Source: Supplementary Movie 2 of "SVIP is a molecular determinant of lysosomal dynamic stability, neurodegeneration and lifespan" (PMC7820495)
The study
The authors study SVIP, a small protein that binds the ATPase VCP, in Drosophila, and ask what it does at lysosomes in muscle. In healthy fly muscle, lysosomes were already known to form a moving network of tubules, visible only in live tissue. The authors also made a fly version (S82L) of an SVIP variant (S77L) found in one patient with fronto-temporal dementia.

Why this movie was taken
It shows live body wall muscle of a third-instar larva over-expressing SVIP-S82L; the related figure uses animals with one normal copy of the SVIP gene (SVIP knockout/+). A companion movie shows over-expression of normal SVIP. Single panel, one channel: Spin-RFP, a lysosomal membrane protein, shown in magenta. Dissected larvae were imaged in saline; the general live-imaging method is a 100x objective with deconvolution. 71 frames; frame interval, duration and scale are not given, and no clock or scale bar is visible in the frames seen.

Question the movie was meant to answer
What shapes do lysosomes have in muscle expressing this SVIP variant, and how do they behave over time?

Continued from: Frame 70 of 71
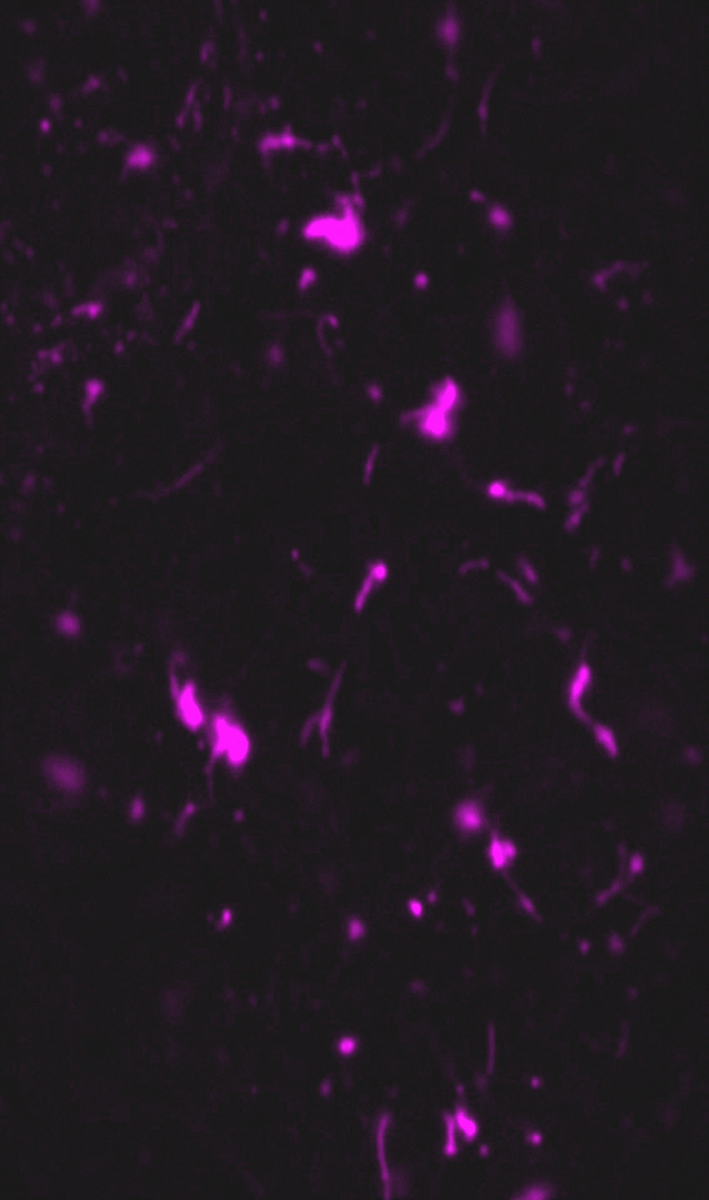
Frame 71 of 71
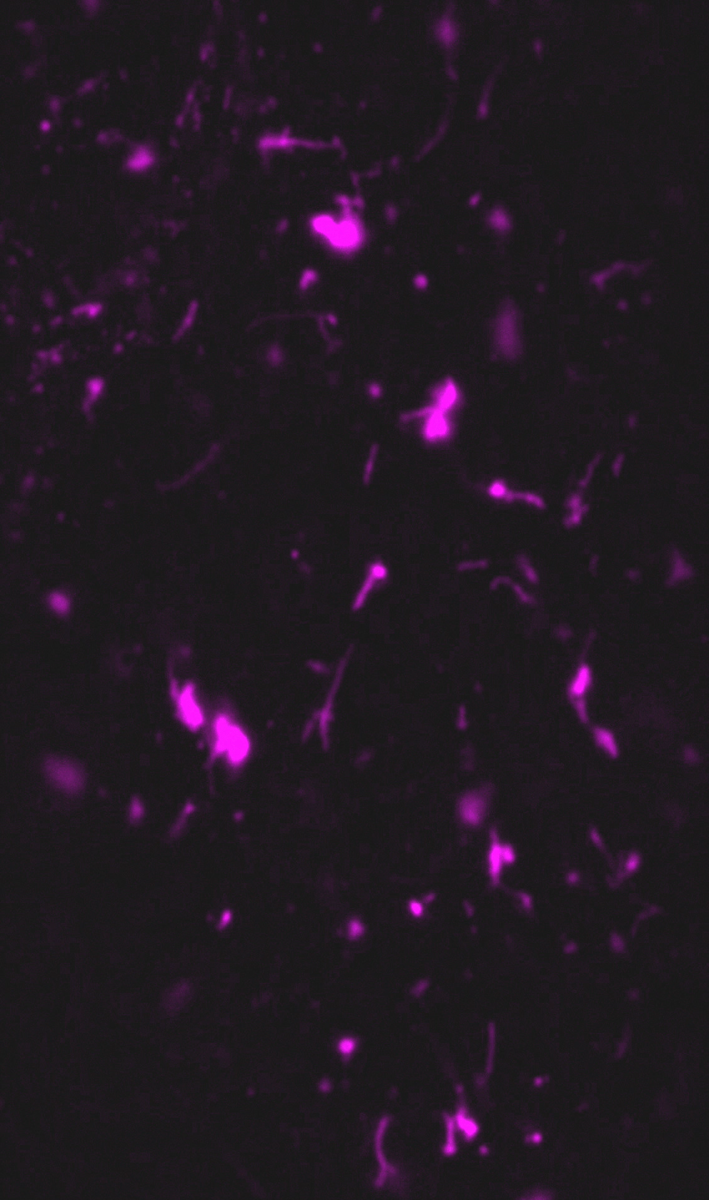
The lysosomes are still remodelling in this last single-frame step, so tubules visibly change shape within one sampling interval. The central lysosome's tail and the freed branched tubule stay apart, which further supports scission. The free piece reaches slightly back toward the stub without rejoining it.

The lysosome to the right of the central one contracts its head, and the bridge to the swelling narrows while the swelling broadens. Membrane is probably shifting outward again, although one step cannot show a lasting trend. The lysosome that earlier exchanged one arm for a tubule on its opposite side elongates while that straight tubule becomes shorter and kinked, consistent with lost tension or partial retraction. The bridged pair keeps its two members, with the waist between them slightly narrower. The heart-shaped lysosome draws in its lobe as its stretched neighbour straightens an arm toward its tubule.

Overall, lysosomes expressing SVIP-S82L combine swollen bodies and vesicles with dynamic tubules. Links form repeatedly, but no lasting cell-wide network appears in this focal plane. Normal SVIP in the companion movie accompanies just such a network, so the variant probably fails to support stable connections rather than tubule growth itself, although one movie of each cannot establish this.

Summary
Lysosomes digest material delivered by autophagy and endocytosis. In healthy fly muscle, earlier work found them as a moving tubular network that needs microtubules and active VCP [PMC4574298]. In this SVIP-S82L-expressing muscle, Spin-RFP shows swollen bodies, small vesicles and separate tubules from frame 1, with no single piece holding more than about a tenth of the visible membrane at the start. The largest bodies mostly hold position while their tubules turn over, though the bridged pair leaves and regains focus between about frames 37 and 57. By frame 19 tubules have lengthened and made brief contacts; by 28 some have apparently been cut. The central lysosome's tail joins a branched tubule at about frame 34 and stays joined for some 30 frames; only the strand beyond the branch point detaches briefly, around 38–40 and at 44. At about frame 65 the tail thins and breaks, and the pieces remain apart to 71. From about frame 44, the lysosome to the right of the central one stretches and sends a swelling along its tubule, which moves back and forth. The heart-shaped lysosome's long link forms at about 54 and is lost by 63. Local links thus form and break without becoming a cell-wide network. Real time is unknown.

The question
The movie answers this largely. Lysosomal shapes are clear: swollen or irregular bodies, small vesicles, and thin, sometimes branched tubules coexist throughout (frames 1, 19, 44, 61, 71). The lysosomes are dynamic: tubules extend, retract, meet and separate, best seen in the central lysosome between frames 28 and 71 and the lysosome to its right between 44 and 71. Tubulation is therefore not abolished, but no lasting extensive network appears in this plane. The companion movie of normal SVIP differs sharply: over 95% of the membrane at its start lies in one connected network, which persists while side tubules come and go. This suggests that S82L lysosomes lack stable connections rather than the ability to grow tubules. They also differ from lysosomes after acute VCP inhibition, which were reported as static vesicles [PMC4574298], so VCP function is probably not wholly lost. Each condition is one movie, with unknown scale and interval, so the link to the variant is strong in contrast but unreplicated here, and speeds cannot be compared. Fusion and fission are inferred, since no contents were tracked and focus shifts mimic both.

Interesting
First, a bright membrane swelling travels outward and back along one lysosome's tubule (out by 48, close to the head at 53–57, out again by 62, partly back by 67). This could be reversible membrane flow driven by motor pull and tension. I am confident of the movement, not the cause. Inhibiting kinesin or dynein, with a microtubule co-label and faster imaging, would test it.

Second, the two large paired lysosomes stay close neighbours and remain distinguishable from frame 1 to 71, and the bridged pair keeps a waist between its members, while thin tubules elsewhere link up repeatedly. Tubule tips may fuse more readily than swollen bodies, or the pairs may be tethered. Confidence is low because saturation could hide contact. Photoactivating one body's membrane marker and following a luminal dye would show exchange.

Third, one side of the imaged region is crowded with small vesicles and short tubules, while large bodies lie mostly elsewhere. This may mark a distinct cytoplasmic zone, perhaps near a nucleus or the surface. The pattern is clear, but depth could explain it. Z-stacks with nuclear, sarcomere and acidity markers would distinguish these.

